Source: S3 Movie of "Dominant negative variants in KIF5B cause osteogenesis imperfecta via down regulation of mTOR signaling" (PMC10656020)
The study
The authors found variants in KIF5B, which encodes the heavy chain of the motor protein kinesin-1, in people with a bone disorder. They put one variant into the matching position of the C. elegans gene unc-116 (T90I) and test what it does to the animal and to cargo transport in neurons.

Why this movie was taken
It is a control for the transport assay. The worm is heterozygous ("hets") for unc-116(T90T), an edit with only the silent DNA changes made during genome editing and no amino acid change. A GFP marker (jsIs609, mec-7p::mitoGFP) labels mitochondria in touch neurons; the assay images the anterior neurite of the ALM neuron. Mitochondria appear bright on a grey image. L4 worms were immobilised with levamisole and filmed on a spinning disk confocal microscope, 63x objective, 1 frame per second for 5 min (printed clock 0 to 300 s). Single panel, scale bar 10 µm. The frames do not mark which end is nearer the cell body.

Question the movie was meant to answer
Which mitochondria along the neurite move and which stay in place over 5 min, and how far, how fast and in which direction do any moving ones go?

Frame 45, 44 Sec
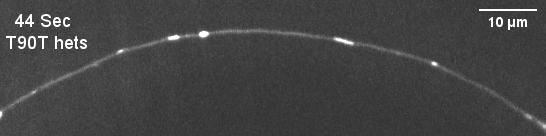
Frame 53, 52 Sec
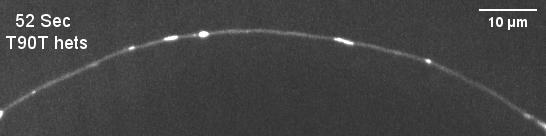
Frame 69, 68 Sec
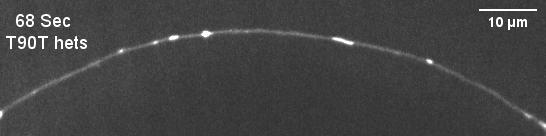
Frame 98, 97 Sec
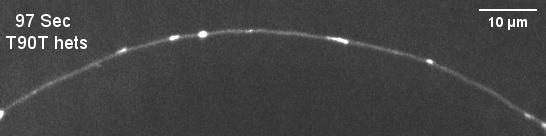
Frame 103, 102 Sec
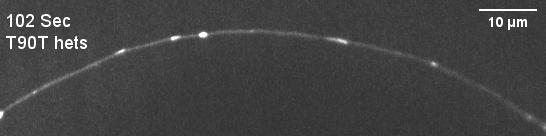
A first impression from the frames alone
A dim speck merges with the largest docked mitochondrion and a brighter small mitochondrion leaves the opposite side. In the frames, a very dim speck merges with the largest body at about 54 s. The body then bulges on its far side. By 73 s a separate spot, about twice as bright as the speck, is running away in the same direction. Simple sliding past should conserve brightness. The gain suggests that the docked mitochondrion gave up material during contact (fusion then unequal fission), or that the speck's arrival freed a hidden neighbour. Docked mitochondria might therefore act as exchange stations and not just obstacles. The brightness comparison is rough, because focus and overlap with the neurite background affect it.

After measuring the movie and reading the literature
A passing mitochondrion tugs a parked one, leaving brighter
In one worm touch neuron, a tiny mitochondrion ran into a large parked one, the parked one shifted about 0.45 µm and sprang back as a small one left the far side, and the one that left was about one and a half times as bright, though whether it took material along is untested.

A docked mitochondrion in one touch-neuron neurite was met by a very dim speck moving, by the paper's axis, toward the cell body. The kymograph shows the speck appearing at the rear of a brighter leftward mitochondrion at frame 41-42, reaching the docked body at 54-55, a tail growing on the far side from 59-60, and one spot leaving in the same direction at 71-72. The first reader described the event correctly.

The test that exchange needs cannot be run: the body's core is clipped at 255 and nothing marks its contents. So material transfer is inferred, not seen.

The gain is smaller than stated. With the neurite subtracted from matched empty frames, the spot rises from 570-606 to about 910-920 units, 1.5-1.6 times; pasting the outgoing spot into the earlier gap returns its full brightness. Against it, the other two passages in this movie changed by -347 and +232 units, as large in absolute terms. Only 1 of 3 passages shows a ratio this high. The body's outline narrows from 10.8 to 10.15 px and its unclipped signal falls by 230-320, but the same measure drifts by about 125 when nothing happens.

A second sign was not in the first report. While the two were joined, the trailing edge of the docked body moved 0.45 µm toward the exit side and returned within about four frames of detachment; extra material on the right could not do that. The neighbouring docked body shifted 0.27 µm the other way, toward its own passer, and also returned. That is 2 of 3 passages; the late passage and the one contact in S4 show no such shift. The two shifts start together, so local stretching of the neurite may contribute. Their recoils are staggered, each at its own passer's detachment, and the faint spot at 264 px stays still, which favours a separate mechanical link at each body. Motors and an elastic anchor are inference.

Transient fusion with unequal fission fits best (about 45%). A small neighbour already on the right flank fits nearly as well (about 30%), and a brightness error in a simple passage remains possible (about 20%).

The source paper plots this event in Fig 3A but labels the body only as stationary. Exchange between moving and docked mitochondria is established: in these neurons, where movers gave material and no docked mitochondrion was seen to split, and in fly axons, with combined fusion and fission. This is a new case of a known kind. The possible reverse direction of the gain and the reversible shift are what is left as new, in one neuron. Unclipped raw data and photoconversion would decide.

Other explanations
1. Hidden neighbour: a small mitochondrion already lay against the right flank and left alone or with the speck. About 30%. For: the body was wider on its right before contact. Against: never resolved as a separate object. Fits brightness and narrowing equally well; the tug only shows attachment.
2. Simple passage with a brightness error from focus, sideways position or overlap. About 20%. For: one event, 8-bit compressed movie, and the other passers changed by 230-350 units too. Against: injection recovers the full value; sliding past does not predict drag and recoil, though crowding or friction might.
3. The speck stayed and an unrelated piece was shed. About 5%. For: identity is lost inside the clipped core for about 5 s. Against: timing and unchanged direction. Still fission of a docked mitochondrion.
4. For the shift alone, local stretching of the neurite: not excluded because both bodies start to move together, but the staggered recoils and the still spot at 264 px speak against it. Whole-field drift is excluded by the still spots.

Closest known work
Nearest: PMC8260276 (opened): C. elegans touch neurons (PLM), same marker type, L4, levamisole or device. Bleached docked mitochondria are crossed by movers, or recover when movers pause or split off part of their fluorescence. Same: cell class, stage, and exchange between moving and docked mitochondria. Differs: the donation reported runs from mover to docked body, and no stationary mitochondrion was seen to split in 4.6 h. Left as new: a possible gain by the passer, and the reversible shift of the docked body.
PMC4705540 (opened): Drosophila larval axons; 27 of 35 fusion/fission events were between stationary and moving mitochondria, including combined fusion and fission with significant size changes, supported by bleaching. Same kind of event, other animal; in the parts read no reversible drag was described.
PMC10998583 (opened in part): pulling force draws out a tubule and causes fission in cultured cells; a possible mechanism for the tail and release.
PMC7478960 (abstract only): KIF5B-driven mitochondrial tubulation in human cells.
PMC3359327 (abstract only): 'kiss and run' fusion then fission in HeLa cells and MEFs.
PMC5997755 (opened with a keyword search only; no match for fusion, fission or stationary).

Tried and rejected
Direct mass balance of the body: impossible, core clipped. Free-width Gaussian fits: unstable on the dim speck. First neurite trace spoiled by printed text, redone. Local-background sums failed beside the bright bodies. Template-subtracted body loss: positive but close to null drift. Left-body comparison: lower before its own passage than after (-265, null -88), opposite to the largest body and consistent with its passer losing signal. Other passages as brightness controls: +232 and -347 units, the same size as the event. Tug in the late passage and in S4: absent.

